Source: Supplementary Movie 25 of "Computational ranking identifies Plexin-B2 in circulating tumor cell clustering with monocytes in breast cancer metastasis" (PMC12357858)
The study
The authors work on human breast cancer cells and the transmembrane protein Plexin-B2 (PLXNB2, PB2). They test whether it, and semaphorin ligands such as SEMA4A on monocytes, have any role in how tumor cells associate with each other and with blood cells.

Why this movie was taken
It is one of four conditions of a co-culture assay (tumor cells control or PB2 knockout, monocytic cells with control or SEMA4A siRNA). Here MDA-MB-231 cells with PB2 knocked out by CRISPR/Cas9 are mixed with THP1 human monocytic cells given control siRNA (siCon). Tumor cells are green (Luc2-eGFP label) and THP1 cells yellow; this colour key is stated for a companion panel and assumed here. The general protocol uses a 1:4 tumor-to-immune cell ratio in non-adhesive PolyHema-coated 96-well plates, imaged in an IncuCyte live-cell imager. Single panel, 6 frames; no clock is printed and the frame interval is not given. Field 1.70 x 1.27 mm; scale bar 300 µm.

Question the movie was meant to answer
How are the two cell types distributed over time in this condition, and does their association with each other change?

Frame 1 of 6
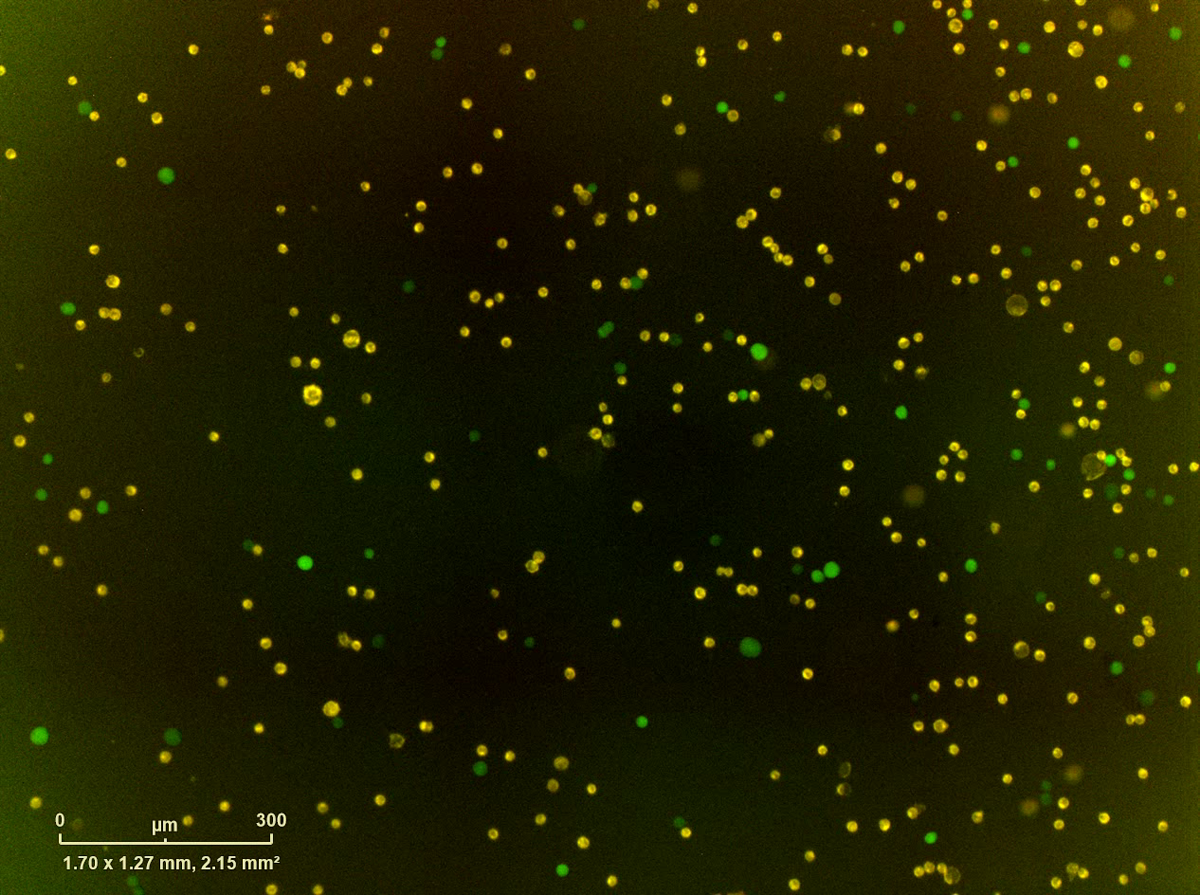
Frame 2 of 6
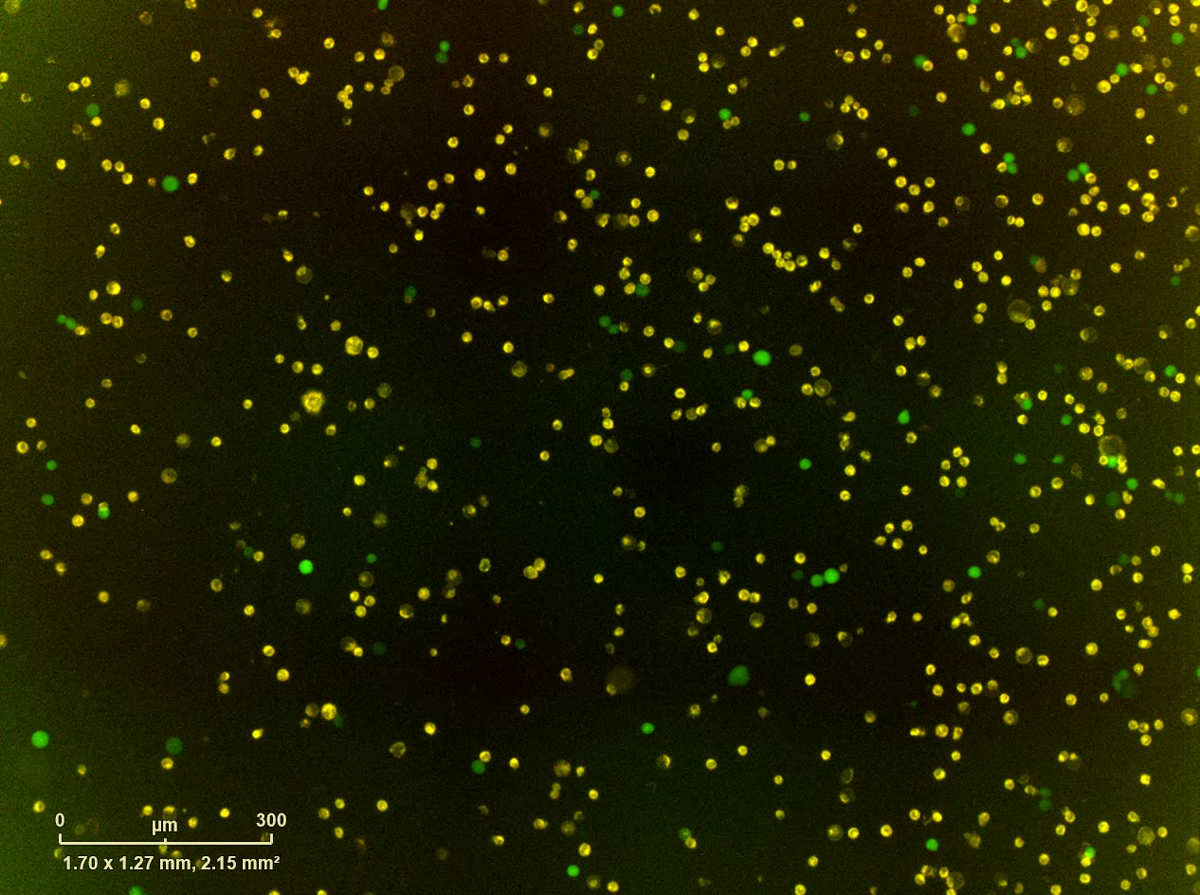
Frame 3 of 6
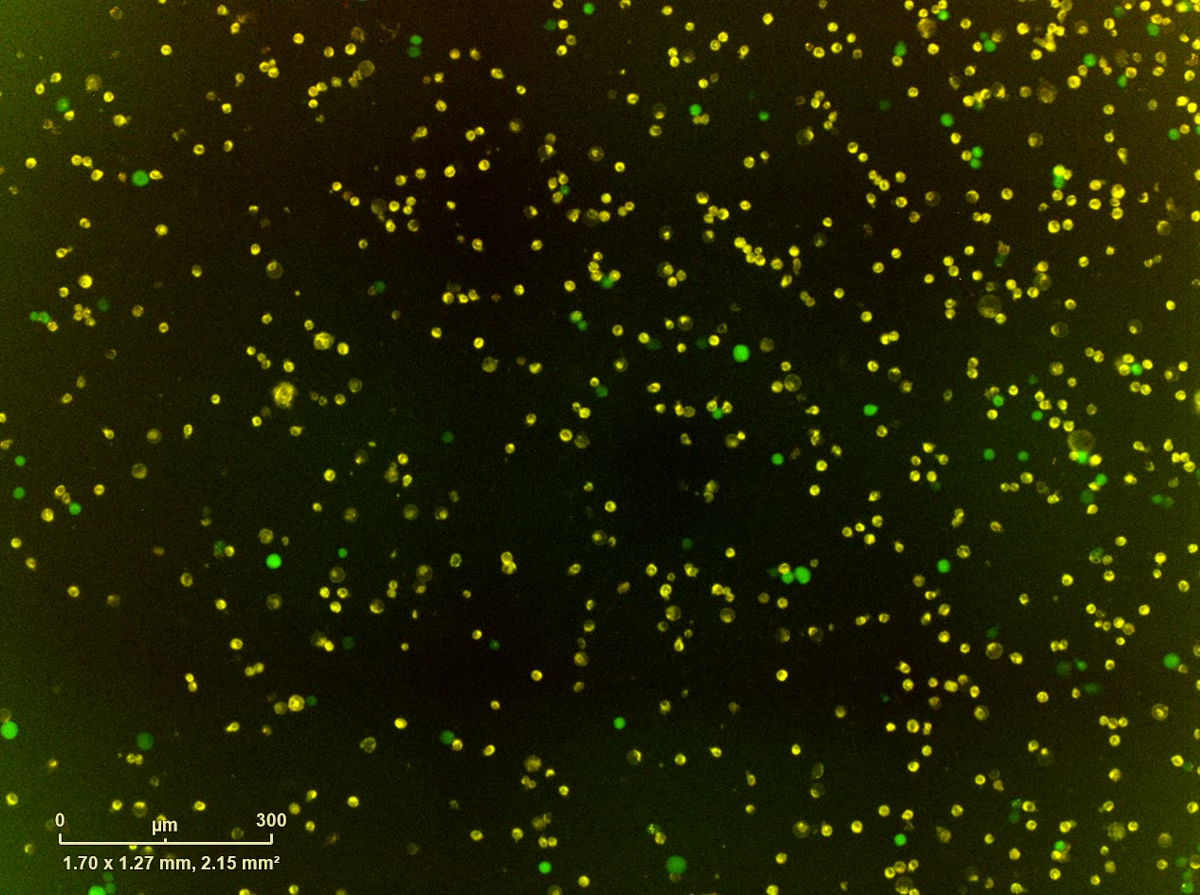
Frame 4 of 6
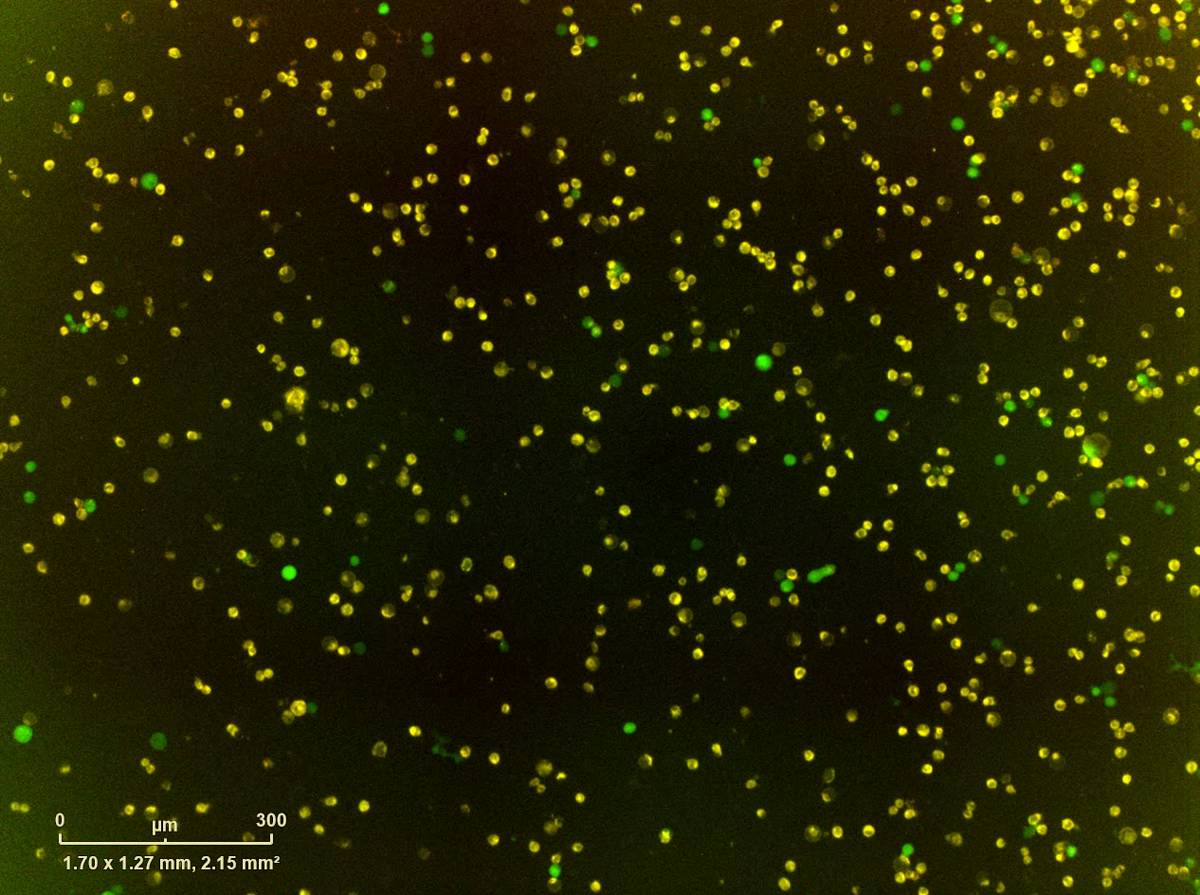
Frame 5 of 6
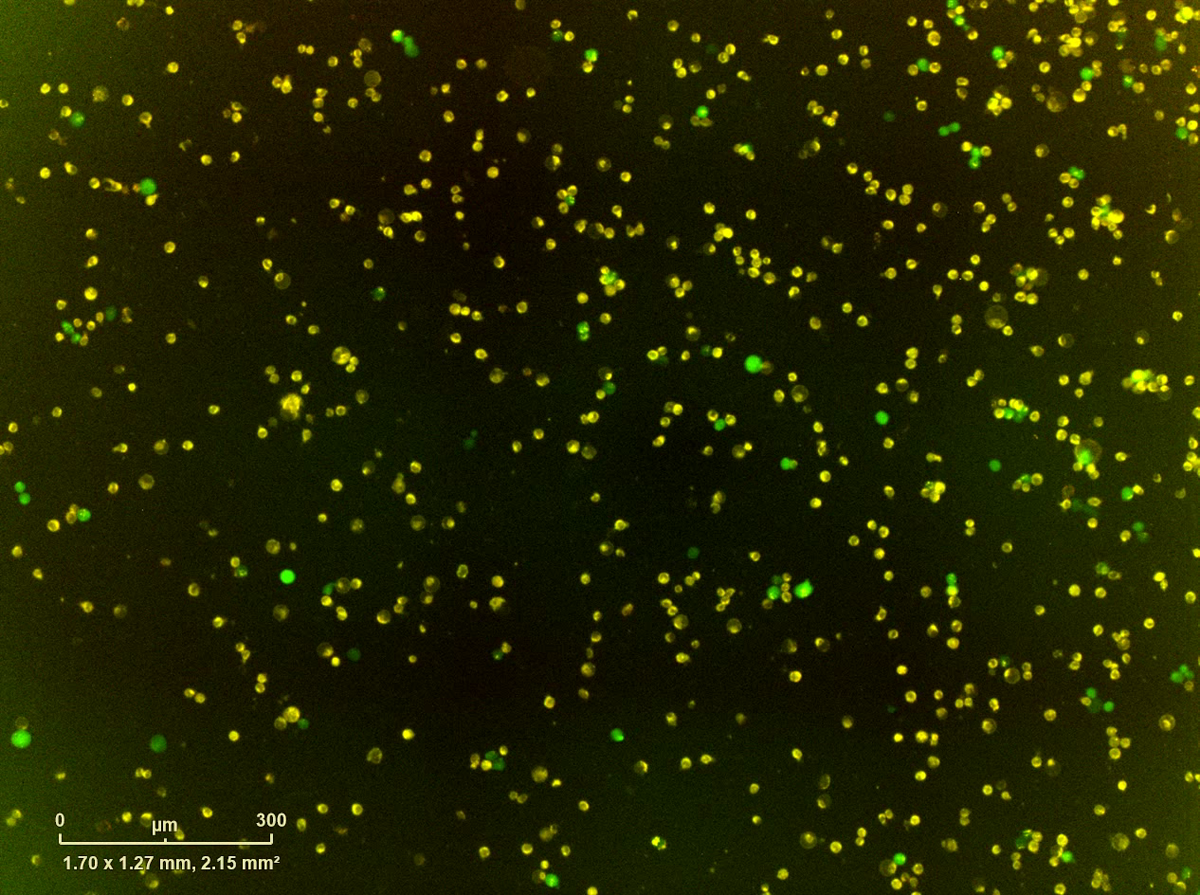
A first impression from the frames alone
Mixed clusters seem to form around dim or broken-up tumor cells, while several bright round tumor cells stay almost bare. THP1 cells gather around faint, irregular or speckled eGFP objects at three sites. At the five-cell group, four THP1 cells close around weak, speckled eGFP in frames 4-5. In contrast, a bright round tumor cell near the close-up centre stays solitary in every frame. PB2-independent association may therefore be partly recognition or uptake of damaged tumor cells (phosphatidylserine or other eat-me signals), a known monocyte behaviour, instead of adhesion to healthy cells. This would make a contact score mix clearance with adhesion. The link to dimness is my impression from a few sites and has not been counted.

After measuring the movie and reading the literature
Monocytes show no marked preference for faint tumor cells
In this one movie faint tumor cells gathered no more monocytes than bright ones (5 of 19 faint cells gained a monocyte contact, against 19 of 37 others), so the suggested preference for damaged cells does not show in brightness or outline; one faint cell that seems to break into speckles among monocytes could be uptake, but it is a single untested example.

First, what is untested: no death or phosphatidylserine label, brightfield or blinded score exists here, so cell damage cannot be judged. Brightness and outline stand in for it.

The first reader saw THP1 monocytes gathering round faint, broken tumor cells while bright round ones stayed bare, and suggested that part of the Plexin-B2-independent contact is recognition of damaged cells.

The sites exist in part. At the five-cell group a dim round green cell lies beside the ring in frames 2-3, speckles lie inside it in frame 4, and dots sit on packed THP1 cells in frame 5. Tracking breaks between frames 3 and 4, so the link is inferred. The upper dim object goes from one to three contacts; the dim cell below the pale body gains none. The solitary cell is bare but of middling brightness, and two bright cells carry THP1 clusters.

The pattern fails when counted. Of tracked cells (56 of 81), 5 of 19 dim ones gained a THP1 contact, against 7 of 13 middle and 12 of 24 bright; the dim-minus-rest gain was -0.28 (CI -0.66 to 0.12). Single frames gave rho -0.11 to +0.03, and outline predicted nothing. One extra contact per dim cell would have been found in 89% of simulations, smaller effects less often. Contacts as a whole exceed chance and rise from 0.74 to 1.44.

Evidence the other way: 25 cells were lost, 8 of them dim, though these would need about 4.75 extra contacts each to restore a +1 effect. KO+si4A frame 5 shows a dim preference (rho -0.29) that its tracked cells do not confirm. A WT+siCon tracked subset leans the same way, WT+si4A the opposite way. The second knockout movie shows more contacts on bright cells in late frames even after colour correction (rho 0.23-0.25). The sign is therefore not consistent between movies.

Best reading, for this movie only: contact is not measurably directed by brightness or outline. Dimness may be expression or depth, as rank persists (inference). Overlap dims one contacted bright cell but is not general.

The paper already plots residual clustering without PB2 (Fig. 5m) and equal Cytotox Red counts (Supp. Fig. S8g). The nearest paper opened, PMC11698428, ties phosphatidylserine-CD36 to THP-1/MCF-7 fusion. Nothing new is established; rare uptake at one site stays possible.

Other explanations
(1) Recognition of damaged cells drives a large share of PB2-independent contacts: about 7%. For: five-cell site, KO+si4A frame 5. Against: 5/19 vs 19/37 here, opposite sign in Fig. 5h KO; pooled Cytotox Red counts at 12 h do not differ with and without tumor cells (Supp. Fig. S8g), though that assay does not show which dead cells are contacted.
(2) Rare uptake or fragmentation at single sites without a population bias, compatible with the best explanation: about 30% for the five-cell site, 1 site seen. For: round green body replaced by dots among THP1. Against: identity gap between frames 3 and 4, very dim signal, coarse colour blocks, overlap.
(3) THP1 lying over a tumor cell makes it look dim or irregular: shown at one site (u 129 to 49), but not general: frame-to-frame brightness change did not follow contact change (rho 0.04, p=0.49, 273 links).
(4) Bright cells are preferred: not shown here (rho +0.03 in frame 5 after colour correction; the earlier +0.25 was bright eGFP counted as THP1). It does persist after correction in Fig. 5h KO late frames; cause unknown, for example faint specks counted as tumor cells. About 15% that a weak real bright bias exists in KO cells.

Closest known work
Nearest opened: PMC11698428: THP-1 and MCF-7 breast cancer cells fuse in part through phosphatidylserine-CD36 (2.8% double-positive after two days; reduced by anti-CD36). Same: THP-1, breast cancer, phosphatidylserine as contact signal. Differs: MCF-7, flow cytometry, two days, fusion. Left as new: nothing established; only a negative count in one movie.
PMC12357858 (source, opened): same movies; less clustering in KO, viability unchanged; no split by tumor-cell condition.
PMC4329225 (opened): HER2 passes from breast cancer cells to primary monocytes and NK cells in 60 min; flow cytometry, no choice of dim cells.
PMC11276568 (opened): direct THP-1 co-culture lowers sub-G1 tumor fraction in other tumor lines; no contact imaging.
PMC9704538 (not opened; abstract): review of phosphatidylserine-driven phagocytosis.

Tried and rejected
First count suggested bright cells gain more (rho 0.25-0.30): rejected here because bright eGFP was counted as THP1 (22 maxima in frame 5); excluding those maxima and linear unmixing agree. Masking as a general cause: not supported. Density confound: absent. Shape: null here; in WT+si4A lower solidity went with more contacts (rho -0.26, p=0.05, 60 of 141 tracked), not pursued. A check returned no output and was rerun as checks. In Fig. 5h WT frame 14 the leak estimate is unstable (0.36 from 11 isolated cells).

